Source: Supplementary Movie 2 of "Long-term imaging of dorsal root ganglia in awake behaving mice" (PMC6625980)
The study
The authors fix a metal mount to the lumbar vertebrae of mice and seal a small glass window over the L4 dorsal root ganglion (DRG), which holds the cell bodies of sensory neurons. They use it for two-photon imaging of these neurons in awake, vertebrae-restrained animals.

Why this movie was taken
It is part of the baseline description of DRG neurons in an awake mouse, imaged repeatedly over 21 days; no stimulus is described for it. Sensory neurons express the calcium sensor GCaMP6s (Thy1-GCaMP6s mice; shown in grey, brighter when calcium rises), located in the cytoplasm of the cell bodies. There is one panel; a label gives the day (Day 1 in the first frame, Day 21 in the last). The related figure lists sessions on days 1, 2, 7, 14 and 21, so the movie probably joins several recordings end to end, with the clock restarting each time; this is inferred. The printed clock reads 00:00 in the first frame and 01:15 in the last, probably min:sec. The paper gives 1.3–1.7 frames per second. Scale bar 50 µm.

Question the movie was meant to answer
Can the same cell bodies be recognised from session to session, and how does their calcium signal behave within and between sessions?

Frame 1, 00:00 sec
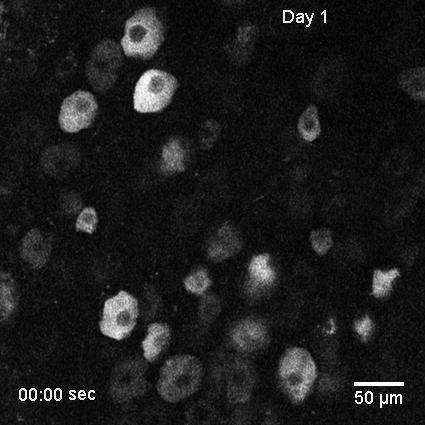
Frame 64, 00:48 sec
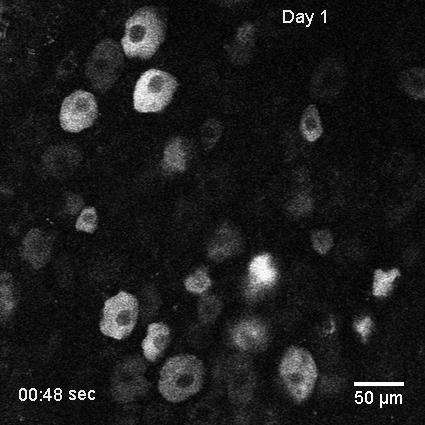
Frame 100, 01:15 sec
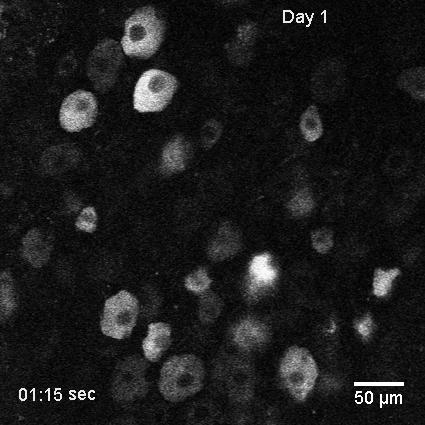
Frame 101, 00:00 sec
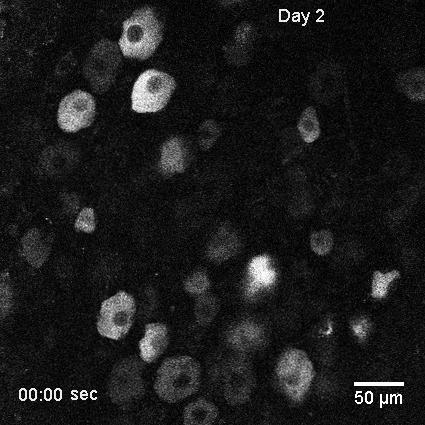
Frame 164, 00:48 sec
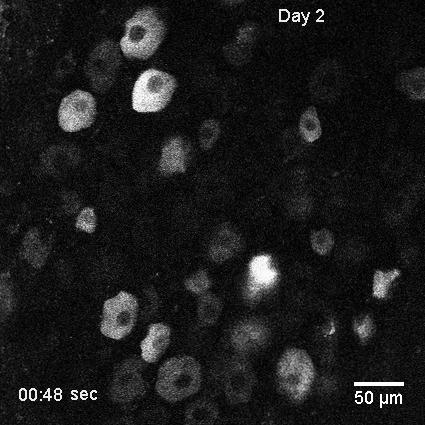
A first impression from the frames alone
One afferent appears to switch from a sustained high-calcium plateau to brief, fully cleared calcium bouts over three weeks. Seen: on Day 1 the soma ramps and stays high, and on Day 2 it is high from the first frame to the last. Only a faint soma lies there on Day 7. On Days 14 and 21 a tapered soma at nearly the same offset from the same small neighbour makes transients that clear within seconds. Established: GCaMP6s dims within seconds once calcium is cleared, so a plateau needs continuing entry or impaired clearance. Inference: if this is one cell, a neuron that looked overloaded soon after surgery recovered normal clearance. That would suit transient post-surgical ectopic firing, or a tonic afferent whose load differed between sessions. Rival: a blurred soma just below the plateau cell is also lost after Day 2, so a depth change may have swapped one cell for another.

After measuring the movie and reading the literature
Bright neuron dims between sessions; cell identity uncertain
At one spot in a mouse sensory ganglion, a cell body that glows steadily in the first two recordings gives way to a dimmer one with shorter flashes weeks later, but the imaging depth also changed, so this one case does not show a cell recovering from surgery.

What the claim needs comes first. It needs proof that one cell was followed (a z-stack) and proof that early brightness was excess calcium (a nerve block or calcium-insensitive excitation). Neither can be run on this movie. The claim rests on one site in one animal.

What is seen: below and right of centre lies the brightest object of the first two sessions. On Day 1 its signal climbs from 138 to 196 grey levels and stays up; on Day 2 it never drops below 162 but sags by almost a fifth and recovers. In relative terms the changes are modest, 42% and 22%, so "plateau" means bright throughout. On Day 7 only a faint soma lies there. On Days 14 and 21 a larger, nucleated soma shows bouts lasting 17 s and at most 8 s above half-maximum. The fall, 4- to 7-fold, exceeds that of all ten landmark cells. That counts against explaining it as everyday variability alone.

One cell or two? The early object is a compact nucleus-free core with a blurred tail. Core and tail brighten together and their outline (52x35 px) resembles the later soma (54x35), as if one soma were clipped near its edge. But alignment is good only to about 4 to 14 px, a random point would match some soma one time in ten, and the imaging plane changed: fine detail correlates at 0.98 between Days 1 and 2 and at most 0.77 otherwise. I put one cell ahead, with two overlapping somata a close rival. Days 1 and 2 may add little independent weight. Drift within Day 1 is small.

Recovery from surgery is not supported. Imaging began more than 4 days after implantation, and population activity was flat over 21 days. Cell F does the reverse: a 10 s transient on Day 1 and an unfinished 38 s elevation on Day 21, plotted by the paper as cell 3. Sustained events are too rare to show any trend. No clearing event exists in the bright sessions, so clearance is untested. Macrophages were still raised a week after surgery, so residual inflammation is not excluded.

The other movies cannot test the switch. A bright soma dims 2.2-fold between Movies 3 and 4, but its neighbours dim too; in Movie 1 two of five somata, bright while awake, dim more than 2-fold under anaesthesia.

The paper says individual neurons were not always active in every session, citing this movie, and does not trace this cell. Its baseline, the lowest 2 s, would understate a persistently bright one. Nerve lidocaine, shown elsewhere to reveal true baseline, plus a z-stack would decide.

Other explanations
(1) Two somata at different depths, about 35%. For: nucleus-free compact core against a larger nucleated soma; blurred soma below also lost after Day 2; plane change; fall outside 10 of 10 landmarks; 10% chance of a random positional match. Against: matching outline and synchronous tail.
(2) High expression or nuclear-filled indicator with little excess calcium, about 10%. For: dF/F only 0.42 and 0.22, no visible nucleus. Against: Day 1 ramp and Day 2 sag; nucleus clear later, if the same cell.
(3) Post-surgical overload recovering to normal clearance, about 5%. For: high then low. Against: first session >4 days after implantation; active fraction and activity flat over 21 days; cell F has a 10 s transient on Day 1 and a 38 s elevation, still high at the end, on Day 21 (1 of 1 such counter-case); sustained (>25 s) dF/F events do not fade with time: after merging duplicate positions, 2 somata on Day 1, 0 on Days 2 and 7, 1 on Day 14, 1 on Day 21, of 33-41 detected positions per session, too few for a trend test; no clearing event on Days 1-2. Not excluded: macrophages were still above sham on day 7 after surgery.
(4) Axial drift within Day 1 creating the ramp: minor. First and last 20 frames correlate 0.963, interleaved control 0.972, the same small gap as other days (0.006-0.010). Small contributions remain possible: cell C +6%, r 0.80; neighbour +5%; B, D, H -3 to -4%.

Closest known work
Nearest: PMC6625980 (source, opened). Same field; reports that single neurons vary between sessions while the population is stable. Left as new: only the description of this one untraced, persistently bright site and that a lowest-2-s F0 understates it.
PMC11058805 (opened): same line and preparation; ~14% spontaneously active, stable over days after sham surgery, raised after nerve injury; no single-cell plateau-to-bout change in the passages read.
PMC11017743 (opened): GCaMP6s in L4 DRG; nerve lidocaine silences spontaneous firing and reveals true calcium baseline; inflammation model, no weeks-long tracking.
PMC6529466 (search abstract only): acute spontaneous activity in L4 DRG after adjacent nerve transection.
PMC7318612 (search abstract only): z-motion artefacts in awake imaging; general support for the plane rival.

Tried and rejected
Saturation, frozen or repeated frames (minimum frame difference 6 grey levels), whole-field brightness and gross within-session drift: rejected as main causes. Affine landmarks: too imprecise to prove identity. Pixel-wise relative-response map: inconclusive at soma edges. Automated count: it listed some somata twice, which I merged, and its dF/F cut-off missed the target on Days 1-2, so it cannot count persistently bright cells. First flow alignment failed for Day 21 and was repeated. Several positions in other movies in a check were off-centre; replaced by a check. Days 1 and 2 are so alike (0.98) that their independence cannot be settled from the movie.

